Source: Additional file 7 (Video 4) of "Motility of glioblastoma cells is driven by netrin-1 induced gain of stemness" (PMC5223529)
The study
The authors examine the secreted guidance protein netrin-1 in human glioma samples, mouse xenografts and cultured cells, and ask how it relates to stem-like tumour cells and their movement.

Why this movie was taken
Tumours contain both stem-like and differentiated cells, so the authors mixed about 1000 primary human glioblastoma stem-like cells (GBM9, unlabelled) with about 1000 U251MG glioblastoma cells carrying GFP (green) and overexpressing full-length, Flag/HA-tagged netrin-1 (NTN1FH). The mix formed a spheroid over 24 h and was then embedded in Matrigel. This is the full-length netrin-1 condition; companion movies show control U251MG cells and cells making only a central netrin-1 fragment. Single panel: transmitted light (grey) overlaid with GFP, 10x objective, Cell-IQ system. Clock printed top right, from 0 h to about 23 h 18 min; the stated interval is 30 min, but the frame count and clock suggest about 20 min. Scale bar 200 µm.

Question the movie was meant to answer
How does the mixed spheroid behave in the matrix over a day, and where are the green and unlabelled cells?

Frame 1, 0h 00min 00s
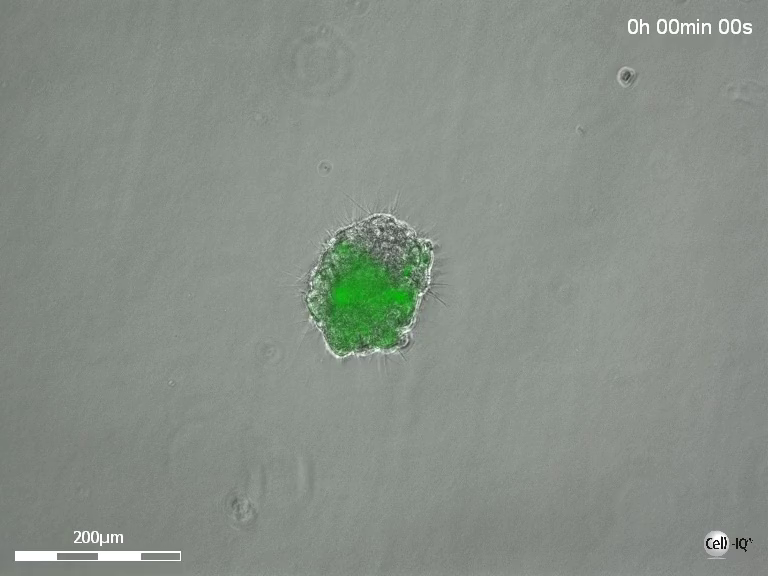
Two human glioblastoma populations share this aggregate: unlabelled stem-like GBM9 cells and GFP-marked U251MG cells that overexpress full-length netrin-1. Cell-cell adhesion holds the spheroid together, while cells at its surface can grip the surrounding Matrigel, which is rich in laminin and collagen IV, through integrins and pull themselves outward. Netrin-1 is a secreted, laminin-related cue; in other systems it acts through receptors such as DCC, neogenin and UNC5 to alter adhesion, motility and survival. Because it is secreted, the U251MG cells could influence their GBM9 neighbours as well as themselves. The experiment asks whether this mixture stays together or invades, and which population leads.

At the start the spheroid is compact, roughly 150 by 170 µm, and no cells have visibly left it. The two populations are already unevenly distributed after their day of aggregation: GFP fills the centre and one end, whereas a cap at the opposite end and parts of the rim are largely unlabelled, so probably GBM9-rich, although dim U251MG cells cannot be excluded and out-of-focus GFP blurs the boundary. The surface cells are already engaging the matrix, with fine spikes tens of micrometres long radiating around most of the edge. These are probably actin-based protrusions, though some could be matrix strands pulled taut.

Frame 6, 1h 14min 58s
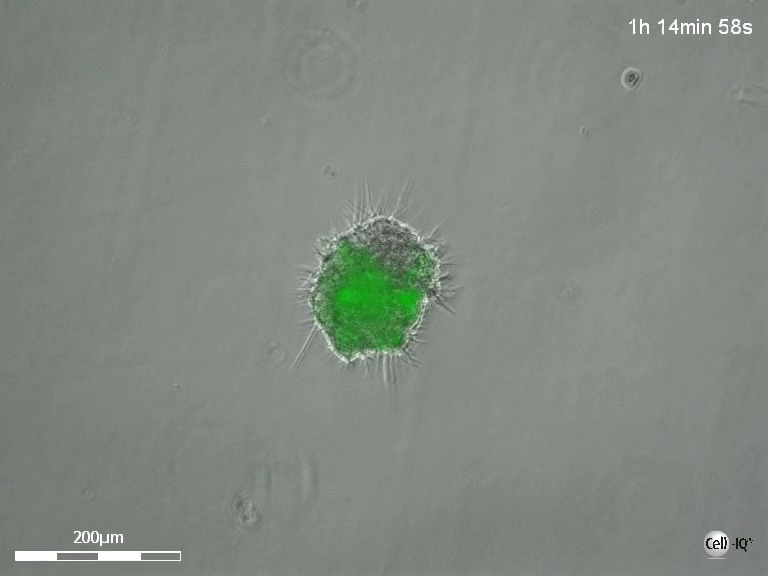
The surface cells are probing and gripping the Matrigel more strongly, but the spheroid has not yet begun to disperse. Spikes that were fine and short have lengthened, thickened and multiplied over 75 minutes. Those at the GFP-rich end begin to extend within the first 15 minutes, those on the unlabelled cap lengthen from about 30 minutes, and one on the flank, clear by 45 minutes, now reaches about 60 µm. This stepwise growth favours cell protrusions, probably driven by actin polymerization and stabilized by integrin adhesion, although matrix drawn into strands by traction could contribute.

Both the GFP-rich and the unlabelled regions bear spikes, so neither population clearly leads; the spikes carry no detectable GFP, but they may be too thin to show it. The body keeps nearly the same size and GFP pattern, while bulges and a notch along its edge have smoothed, probably as cell-cell adhesion and cortical tension pull surface cells into a tighter sheet. Whether netrin-1 drives any of this requires the control spheroids.

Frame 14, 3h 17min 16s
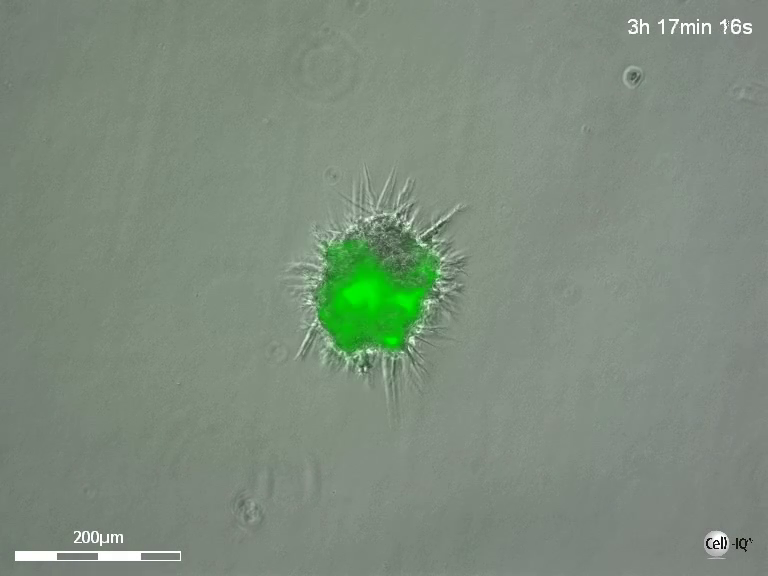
The surface cells have shifted from fine probing to building sturdier, longer-lived protrusions into the Matrigel, while the spheroid body remains intact. The longest are paired spikes at the GFP-rich end, which roughly double to about 80 µm, and a stout process at the shoulder of the unlabelled cap lengthens steadily from about 1.5 h to roughly 50 µm by 3 h. The long flank spike instead shortens slightly and broadens, so these structures remodel individually, as expected of adhesive cell extensions balancing actin growth against contraction. The base of the fringe is now coarser and the smooth rim is breaking up, so the earlier tightening was temporary; surface cells are probably starting to push outward. A small granular knot appears beyond the GFP-rich edge near 3 h, perhaps an emerging cell or shed material.

The GFP domain keeps its outline. Its abrupt brightening at 3 h 17 min is an imaging change, not increased expression, because the companion control and netrin-fragment spheroids brighten at the same clock time. Neither population clearly leads.

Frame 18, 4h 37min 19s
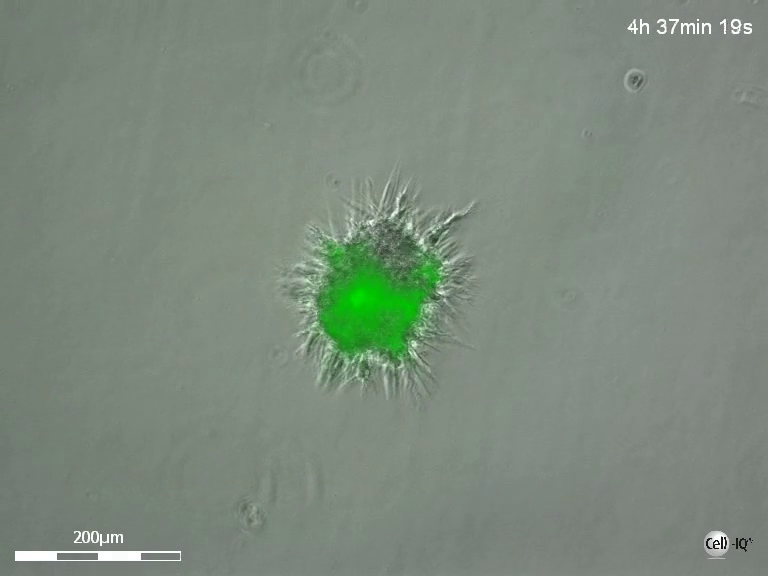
The surface cells are moving from scattered probing to a collective push into the Matrigel, with the first sign that cell bodies may follow their protrusions. The spaced spikes have filled in to a dense, coarse fringe around almost the whole spheroid, most strikingly at the GFP-rich end. There, the longest paired spikes retract after about 4 h, from roughly 85 to 60 µm, as their neighbours lengthen. Such turnover suggests that actin growth and contraction are pulling on integrin-anchored extensions.

At the shoulder of the unlabelled cap, the stout process extends slightly, and a thick, dark swelling at its base shifts outward by some 15 µm, probably a cell body or cytoplasm entering the process. It shows no clear GFP, so it may be a GBM9 cell. GFP also reaches a little further into the base of the fringe at the opposite shoulder, so U251MG cells may be advancing too. No cell has clearly detached. The brightest GFP patches fade again, in keeping with an imaging change.

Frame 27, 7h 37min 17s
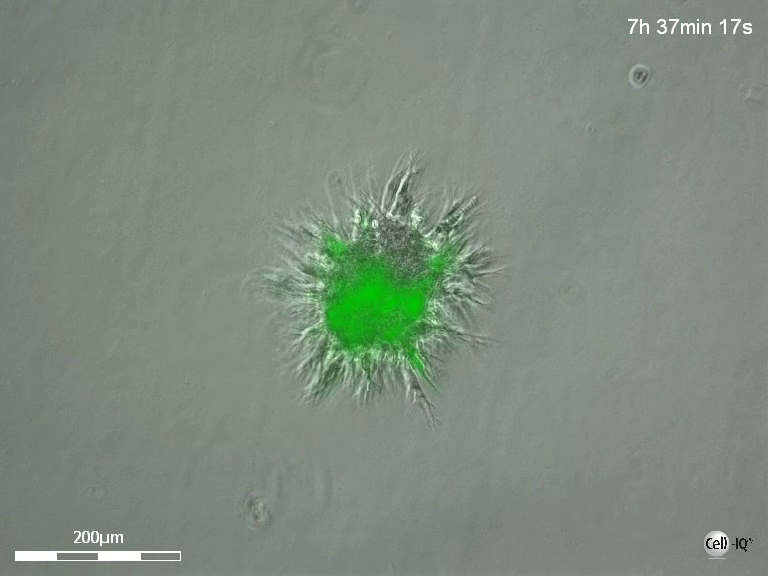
Cells of both regions are now streaming out of the spheroid along their protrusions, and U251MG cells clearly take part. At the GFP-rich end, a lobe of the marked mass begins to draw out by about 6 h and becomes a tapered, bright process roughly 45 µm long. It is probably a netrin-1-overexpressing cell squeezing outward while still attached. Just beside it, a forked extension without detectable GFP grows at the same time and reaches about 90 µm from the core, the longest at this end, so marked and apparently unlabelled cells leave side by side. Faint GFP also enters the fringe beside the unlabelled cap, so the early lack of GFP in thin spikes did not mean these cells were passive.

The cap is advancing too: a process near its apex thickens and darkens from about 6 h to reach roughly 75 µm, and the shoulder process broadens with little net advance, probably as unlabelled cell bodies, perhaps GBM9, move in. The fringe now spans about 300 µm, up from 235 µm, while the GFP core barely changes size. Invasion therefore comes from the surface, probably through integrin-anchored traction, and not from swelling. Neither population clearly leads, and no cell has clearly detached.

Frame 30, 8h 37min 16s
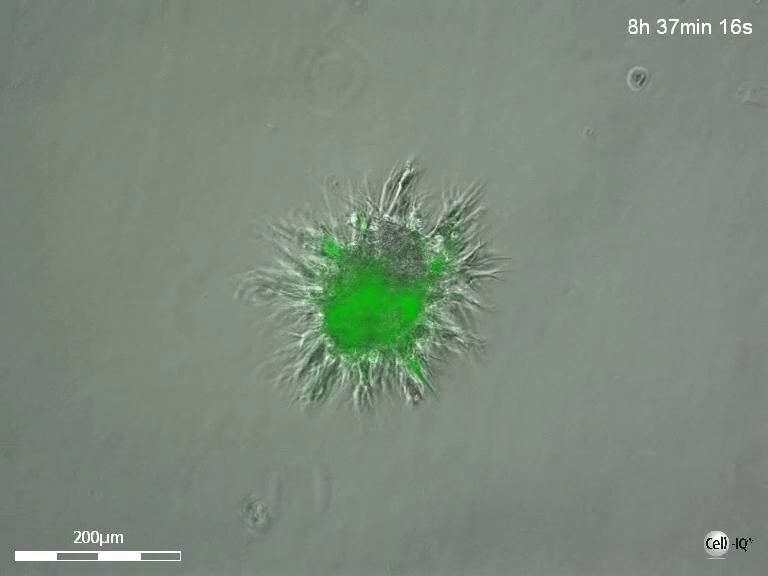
Surface cells keep advancing, but individual invaders now let go and reset while neighbours hold their grip. Just beyond the marked process at the GFP-rich end, the forked extension without detectable GFP reaches farthest until about 8 h 17 min. Within the next 20 minutes its branches withdraw by 35-40 µm, leaving a dark, compact body near their base. So fast a collapse suggests adhesion loss and actomyosin contraction, perhaps rounding before division; injury is possible, and no division is seen.

The neighbouring U251MG cell probably keeps moving out: its GFP shifts roughly 10 µm and a dimmer gap opens toward the core, though a thin link may remain. GFP beside the cap likewise looks more isolated. The cap's stout shoulder process gives way to rounded bodies by 8 h, and a long flank spike retracts. Even so, the fringe widens modestly, to about 330 µm, around an almost unchanged core, so net invasion continues through asynchronous extension and retraction.

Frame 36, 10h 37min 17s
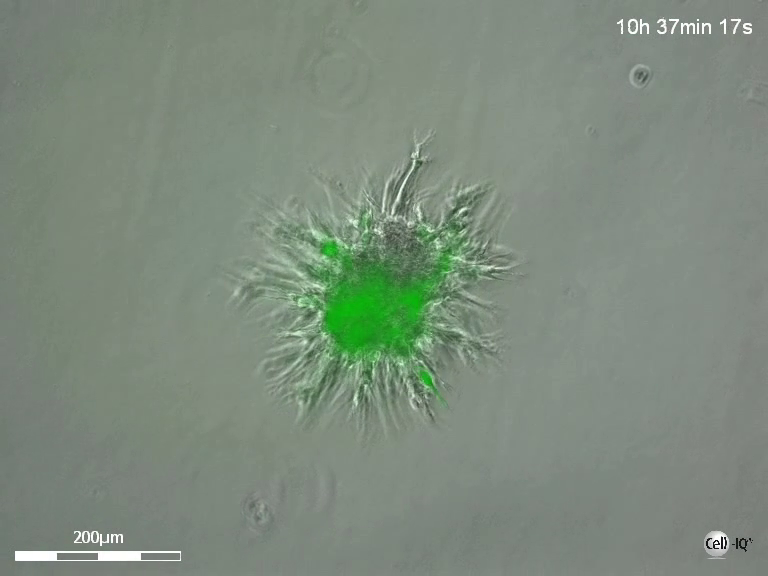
Invasion is becoming cell by cell, and a U251MG cell now travels almost alone. The tapered, GFP-bright cell at the GFP-rich end condenses into a spindle with a thin leading process, and its body moves roughly 15-20 µm farther out, leaving at most a fine link to the core. That is probably front traction followed by rear release. The dark neighbour that had collapsed re-extends by about 25-30 µm within the next 20 minutes and then keeps remodelling. This makes lasting injury unlikely and favours a reversible loss of grip.

The farthest invader is unlabelled: the process at the cap's apex grows by some 35-40 µm to exceed 100 µm, gaining a swelling and a branched tip, probably a GBM9 cell sampling the matrix. U251MG cells also spread around the cap, one rounding up, another GFP patch stretching along its flank, and faint GFP appears in the fringe beside the core. The fringe reaches about 360 µm around a barely changed core, so both regions invade.

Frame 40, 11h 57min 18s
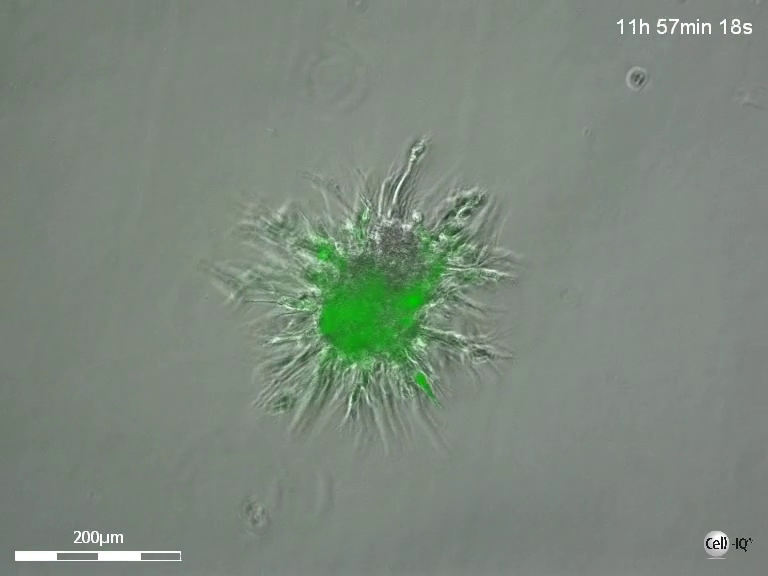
Invasion now advances mainly along the flanks and at the GFP-rich end, while the earlier front-runners pause. Fine processes on the flank beside the cap reach about 30 µm farther out, mostly by 11 h 17 min, those at the GFP-rich end gain roughly 20 µm, and the fringe widens to about 385 µm around a nearly constant core. On the opposite flank, thin processes gather into thicker, straighter bundles, probably because cells are following one another or aligning the matrix by traction.

The cap's apical invader pulls in its forked tip by about 10 µm as the swelling behind it thickens, probably as cytoplasm or the cell body moves forward. At the cap's shoulder, oval cell bodies become distinct within the processes, so cells now occupy paths that protrusions opened.

The lone U251MG cell barely advances. Its dark neighbour disappears between 10 h 57 min and 11 h 17 min, through renewed retraction or by leaving focus; death is not excluded. The rounded GFP cell beside the cap spreads again, which argues against division.

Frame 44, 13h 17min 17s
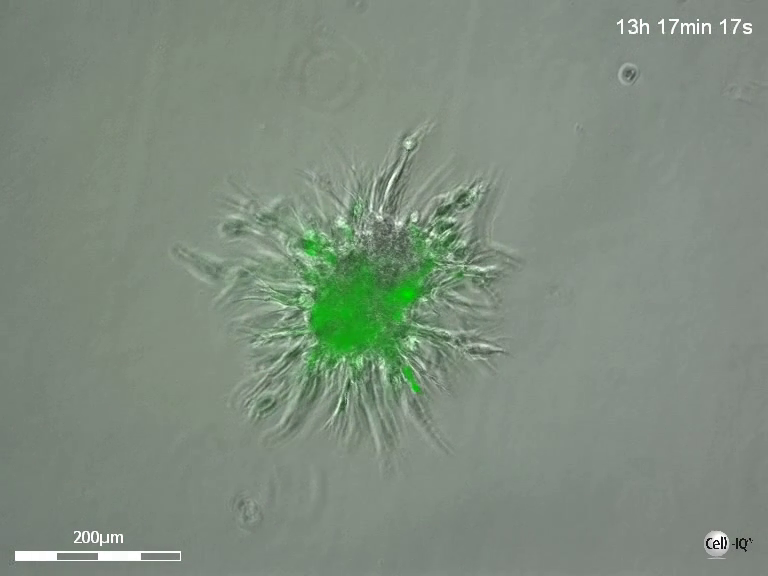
Invasion keeps advancing on the flanks as cell bodies move into the outer fringe, while single cells again lose their grip and recover. On the GFP-rich core's flank opposite the lone U251MG cell, an extension without clear GFP gains roughly 25-30 µm. The fringe now spans about 415 µm around an unchanged core. At the GFP-rich end, an oval body with faint GFP, probably U251MG, shifts outward by some 10 µm.

The cap's apical invader sends its tip about 20 µm farther, and a rounded swelling now sits behind it, probably the cell body or cytoplasm drawn toward a new hold. The lone U251MG cell instead loses its thin leading process, mainly after 12 h 37 min, and shortens to a rod, so it makes no net advance.

On the nearer flank, an invader without clear GFP rounds up by 12 h 17 min and elongates again by 13 h 17 min. The timing would allow mitosis, but no daughters appear, so temporary de-adhesion is equally plausible.

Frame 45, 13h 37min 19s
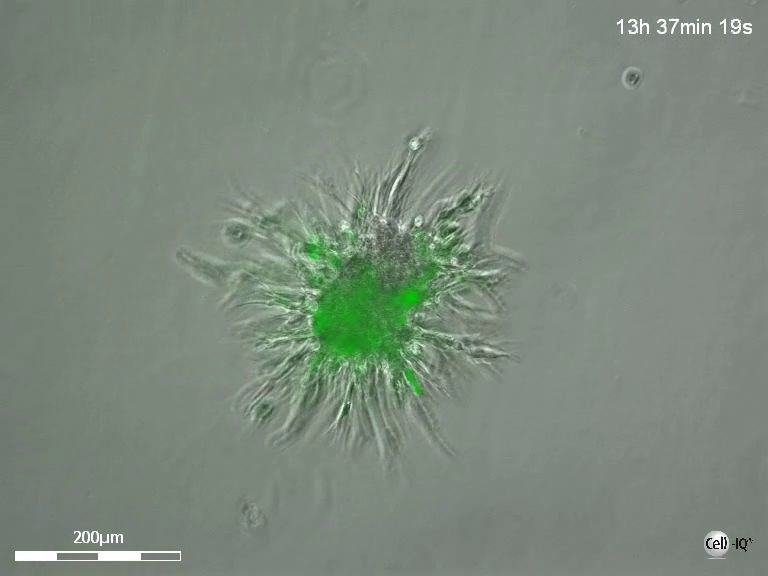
Individual invaders are loosening and changing shape over these 20 minutes, while the wider fringe advances little. Beyond the GFP patch beside the cap, on the flank opposite the lone U251MG cell, an elongated body becomes a distinct round cell about 20 µm across. It has no clear GFP, so its identity is uncertain. It is probably losing adhesion as cortical actomyosin contracts; mitotic entry is also possible, but no division is seen. The faintly marked, oval cell at the GFP-rich end also becomes rounder without clear outward progress.

The nearer-flank invader that had recently re-elongated keeps its spindle shape and extends its tip slightly, showing that its hold has returned. At the cap's apex, the swelling appears to edge closer to the tip, consistent with a cell body following an anchored front, though the shift is small. The lone U251MG cell remains a stalled rod. The core stays intact, and its slight GFP fading is probably an imaging change.

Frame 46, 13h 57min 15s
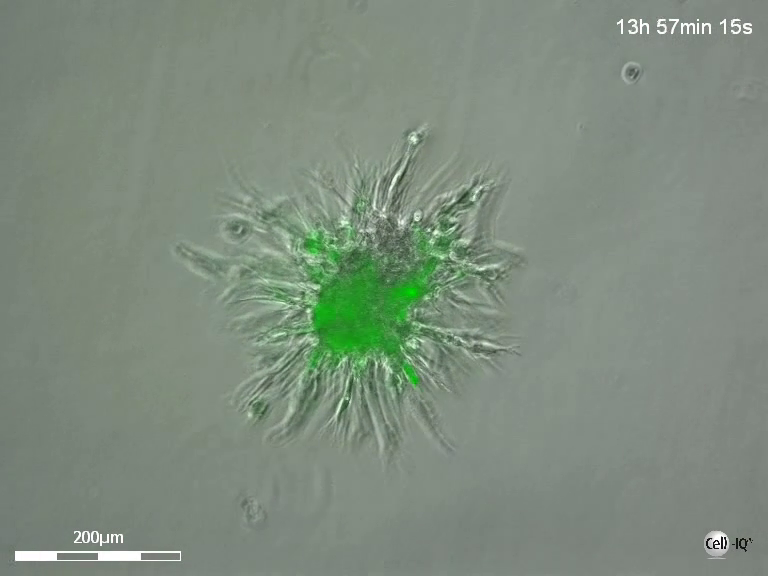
Cells at the spheroid edge are loosening their hold and changing shape, with little net invasion in these 20 minutes. Beside the cap, on the same flank as the lone U251MG cell, one body in the inner fringe resolves into a distinct, roughly 20-25 µm round cell where only spindle-like outlines were visible before. It has no clear GFP, so it may be GBM9. Loss of adhesion or mitotic entry would fit, though movement into focus could also sharpen its outline.

The earlier round cell on the opposite flank has neither divided nor respread, leaving both explanations open. The lone U251MG cell becomes slightly shorter and thicker, probably through continued cortical contraction without a new leading process, so its stall continues. Once the whole-field drift is discounted, the cap's apical invader holds its tip and swelling in place, suggesting that its anchorage persists. The fringe stays near 415 µm around an unchanged core, and neither population clearly leads.

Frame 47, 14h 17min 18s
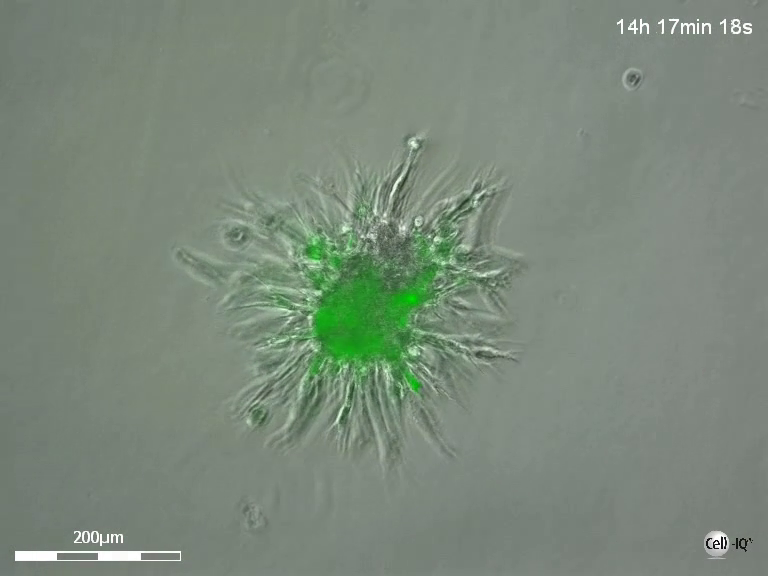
Surface cells keep remodelling their grip on the matrix with almost no net invasion over these 20 minutes. Beside the cap, on the lone U251MG cell's flank, the recently rounded cell loses its crisp outline and becomes a darker, less distinct body. It may be flattening again as adhesion returns, or moving out of focus; no daughter cells appear, so division gains no support. The round cell on the opposite flank remains single and round about 40 minutes after it became distinct. Mitotic arrest or prolonged de-adhesion would both fit.

Once the whole-field drift is discounted, the lone U251MG cell stays a short rod at much the same distance from the core, without a clear new leading process. The cap's apical invader keeps its swelling close behind the tip, so its anchorage probably holds. The fringe remains near 415 µm around an unchanged core, suggesting that extension and retraction are roughly balanced for now, in both regions.

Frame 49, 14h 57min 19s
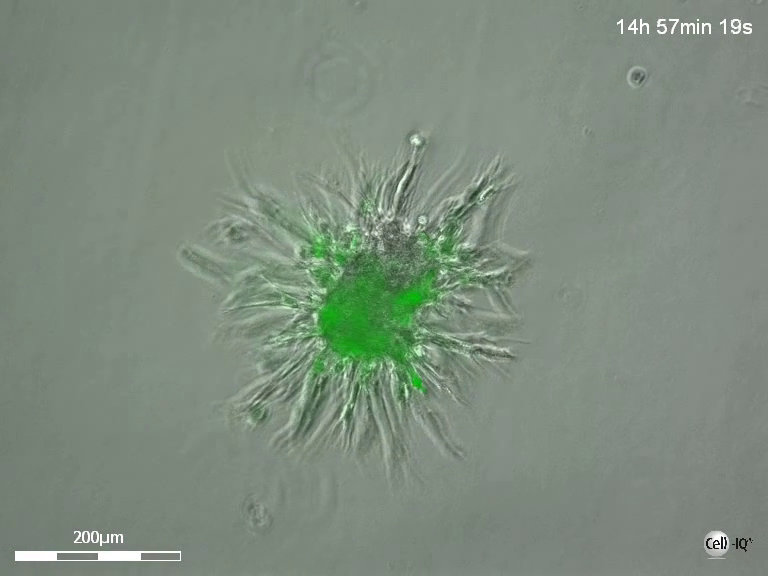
Some cells that had let go are regaining their hold on the matrix, and extension on one shoulder of the cap resumes. On the flank opposite the lone U251MG cell, the round cell stays crisp until 14 h 37 min, then becomes darker, irregular and less distinct by 14 h 57 min. After about an hour rounded, it is probably respreading; mitotic exit has similar timing, but no daughter pair resolves, and a move out of focus is possible. The faintly marked cell at the GFP-rich end instead stays round, so release and recovery are not synchronized across the fringe.

On the cap's shoulder, on the lone U251MG cell's flank, a process reaches about 15-20 µm farther, mostly by 14 h 37 min, as a spindle-shaped body becomes distinct within it, probably a cell following its own front. The lone U251MG cell grows only a short new tip without moving its body, hinting that its stall may be easing. The apical invader stays anchored, and the overall fringe and core barely change.

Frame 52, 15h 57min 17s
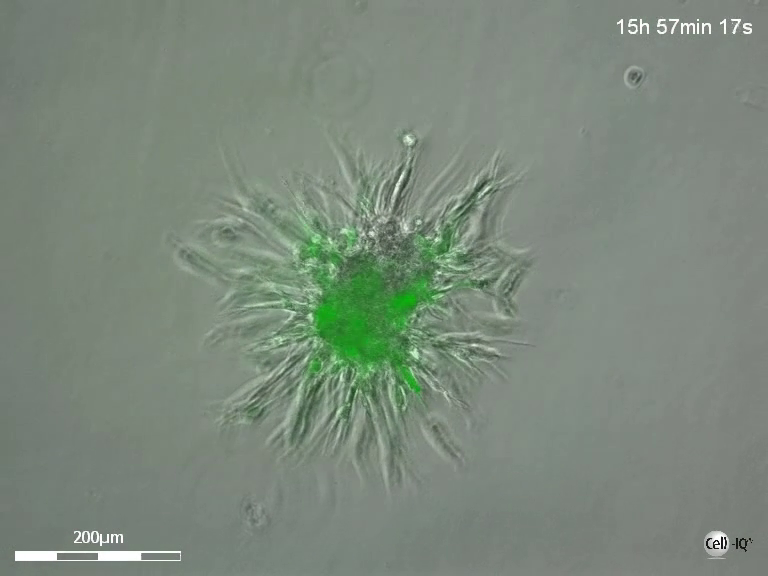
The stalled U251MG cell regains its grip and stretches, though mostly backward. Over the first 40 minutes its short GFP rod becomes a slender spindle of roughly 35-40 µm. The rear extends about 15 µm toward the core while the leading tip hardly gains, and only a hair-thin thread can be traced ahead of it by 15 h 57 min. Cytoplasm is probably flowing into the fine link left earlier, or a new trailing process is forming, so this is respreading more than invasion and the cell may not be fully detached.

On the same flank, GFP reaches out along a curved process by 15 h 37 min, suggesting that another marked cell is leaving the core. Farther out beyond the lone cell, a thin-looking extension resolves into a blunt-ended body nearly 60 µm long without clear GFP. Its rear has probably released, though a focus shift could help expose it. The faintly marked round cell at the GFP-rich end flattens by 15 h 37 min along fine forked processes, probably regaining adhesion after more than an hour rounded. The fringe widens slightly, to about 435 µm, while the core remains intact, so both marked and apparently unlabelled cells keep invading.

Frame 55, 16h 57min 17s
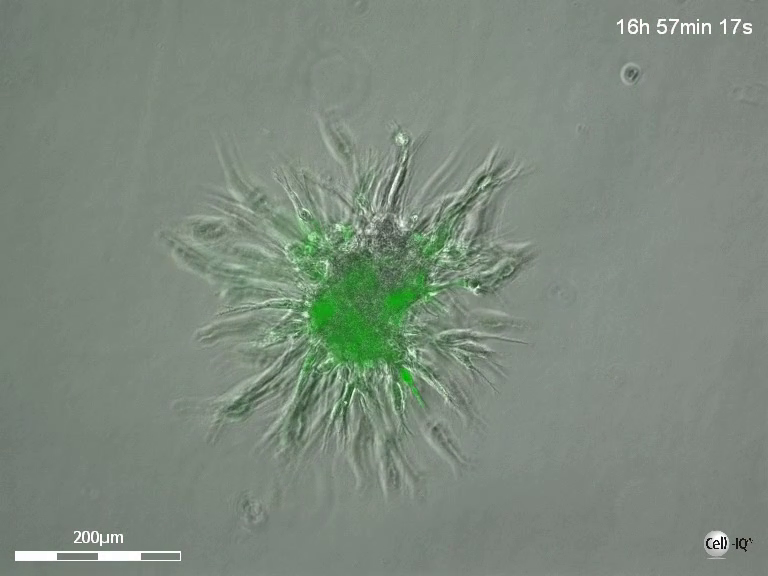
The lone U251MG cell reverses its backward stretch and rebuilds a front. Its rear begins to pull back from the core within 20 minutes, leaving a short teardrop. The hair-thin thread at its front lengthens meanwhile and, from about 16 h 37 min, fills with GFP, its tip ending roughly 20 µm farther out. The body hardly advances, so this is probably renewed front-rear polarity, with rear contraction preceding or accompanying actin-driven extension, rather than completed migration. Beside it, an oval outline with faint GFP elongates into a spindle with a splayed, forked tip by 16 h 57 min, probably a second U251MG cell anchoring a new front.

On the opposite side of the cap's apex, a blunt, elongated body without clear GFP becomes distinct within the processes and its tip gains perhaps 15 µm. Nearer the cap, an oval body appears at the base of a fine process by 16 h 37 min. Both are probably cells following their protrusions, though movement into focus may contribute. The faintly marked, formerly round cell at the GFP-rich end draws out into a spindle, consistent with respreading. The apical invader holds, while the fringe widens slightly, to about 450 µm, around the intact core.

